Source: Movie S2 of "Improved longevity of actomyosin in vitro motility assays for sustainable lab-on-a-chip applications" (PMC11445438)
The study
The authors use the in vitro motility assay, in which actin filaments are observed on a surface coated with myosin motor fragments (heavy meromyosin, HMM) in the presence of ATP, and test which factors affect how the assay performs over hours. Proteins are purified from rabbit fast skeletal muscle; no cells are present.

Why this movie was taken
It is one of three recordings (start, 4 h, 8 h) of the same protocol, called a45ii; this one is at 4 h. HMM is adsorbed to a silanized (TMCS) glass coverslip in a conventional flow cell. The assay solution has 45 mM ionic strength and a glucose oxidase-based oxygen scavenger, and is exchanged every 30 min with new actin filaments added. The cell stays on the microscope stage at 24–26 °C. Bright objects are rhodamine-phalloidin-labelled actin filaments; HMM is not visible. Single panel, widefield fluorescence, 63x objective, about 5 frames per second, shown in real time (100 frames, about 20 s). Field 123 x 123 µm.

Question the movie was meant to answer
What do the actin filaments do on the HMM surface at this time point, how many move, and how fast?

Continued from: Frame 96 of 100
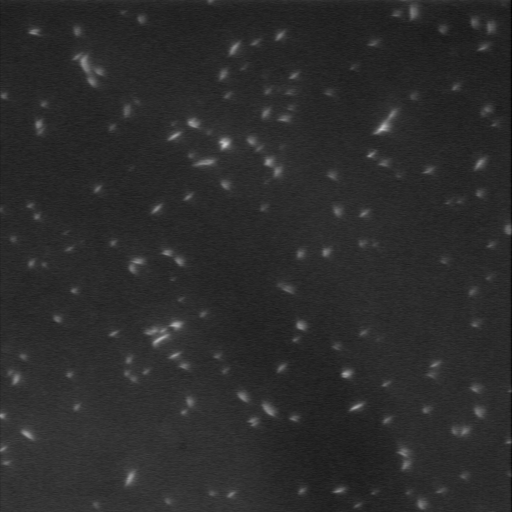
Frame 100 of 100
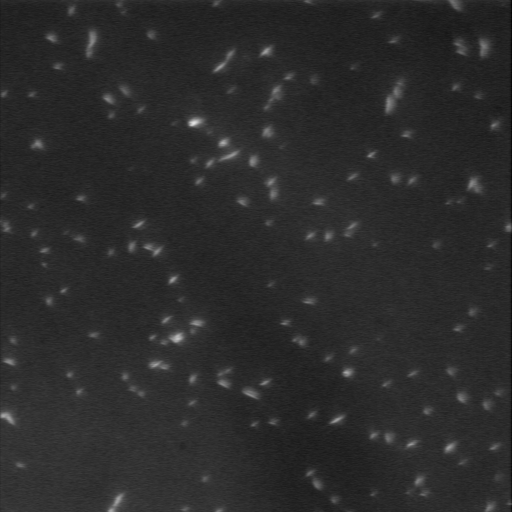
HMM keeps most actin sliding at about 6 µm/s to the end, with bright filaments near 7. Below centre, two bright filaments each cover 5–6 µm in 0.8 s on the same heading, rotating from steep toward level without slowing.

The convergence at upper left was indeed traffic: the long filament slides up while a shorter one goes down at about 7 µm/s. The dense group at lower left of centre also loosens as a filament glides out about 5 µm. Right of centre, a compact object resolves into two short filaments, one going sideways and one down onto a dim fragment that stays fixed. Different headings favour crossing over severing. They make only about 5 µm/s, a little slow as other short actin has been.

Left of the upper centre, a filament runs onto the bright object caught there about 2 s ago, which stays in place, and their fluorescence sums. Several bright objects and many dim fragments remain anchored. Over these 20 s the arrested share stays near a fifth, but its members change: roughly a third of the actin fixed early on has been released, and newly caught filaments have taken its place. After hours of use the surface works well apart from these local, mostly temporary holds.

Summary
HMM heads bound to the glass hydrolyse ATP and push actin by repeated attachment and release. Because actin is polar, each filament keeps its own heading whatever the orientation of the heads beneath it. After hours of use this system was still working. From start to end (about 20 s), the typical filament slid at about 6 µm/s and the brighter, longer ones at 6.5–7 µm/s, with no visible decline. Headings were spread evenly and filaments passed one another in opposite directions, which rules out flow or drift. Crossings made brief bright spots that separated again.

About a fifth of the objects were stationary at any moment, but membership turned over. Filaments were caught in view: the front stopped and the rear kept coming until the filament was a compact bright spot (near 5.5, 6, 12.5, 15 and 18 s). The reverse was release: the central clump unfolded and left at about 4.5 s, a lower-right one at about 10 s after 3.5 s of holding, and one fixed from the start at about 18 s. So several bright "clumps" were single filaments held at a point while working heads still pushed them. Local inactive heads or adhesion to the glass explain this better than ATP depletion. So-called dead heads are a known obstacle in this assay (PMC6494787).

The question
About 80% of the actin moves (roughly 25–30 of 120–160 tracked objects are fixed in any interval), at a median near 5.8 µm/s net (about 6 along the path); nine in ten movers stay below about 7 µm/s. The movie answers clearly what filaments do, how many move and how fast, within limits: speeds assume 5 frames per second, some fixed dim dots may not be filaments, and crossings hide identities. Frames 22–26 and 84–93 best show release; frames 25–33 show capture.

Whether performance changed with time is less certain. Measured the same way, the two sibling recordings give medians near 4.4 µm/s with about a third stationary (in a much denser field, where tracking is less reliable) and 6.5 µm/s with about 15% stationary. These are the first and second files in the paper's list, so the present one may be the third, captioned 8 h, rather than the 4 h recording it was taken for. Either way, it is not slower than the first.

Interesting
1. Arrest is mostly reversible pinning. Of roughly 32 objects fixed early on, about 10 were released within 20 s and a similar number were newly caught; many holds watched from capture to release lasted about 1–4 s, a few much longer. Confident. Simulations show motors bending and rotating filaments pinned at one end (PMC12056559). Test: minutes-long recordings with dwell-time analysis, with and without blocking actin, which raises the motile fraction (PMC6494787).

2. Near the upper centre, two filaments in turn were held at the same spot to within about 0.15 µm (about 12–15.5 s and from 18 s on), with the spot empty between. This points to a fixed sticky site, such as one dead head. Fairly sure, from one site. Test: map capture sites over many minutes and ask whether they recur.

3. The filament freed from the central clump stayed slow (about 5 µm/s, where equally bright ones make 6.5–7) for several seconds across fresh surface, and was then held again at about 12.5–13.5 s. It may carry its own drag, perhaps a detached inactive head; this is a guess. Test: label HMM and look for motors travelling with slow filaments.

4. The dimmest quarter of movers slid at about 4.8 µm/s against 6.5 µm/s for the brightest. Fewer engaged heads or partial adhesion could explain this, but another study on the same kind of surface found similar speeds for its shortest and longest filaments (PMC6494787). Moderately sure of the difference, unsure of the cause. Test: speed against length at several HMM densities, with better focus.

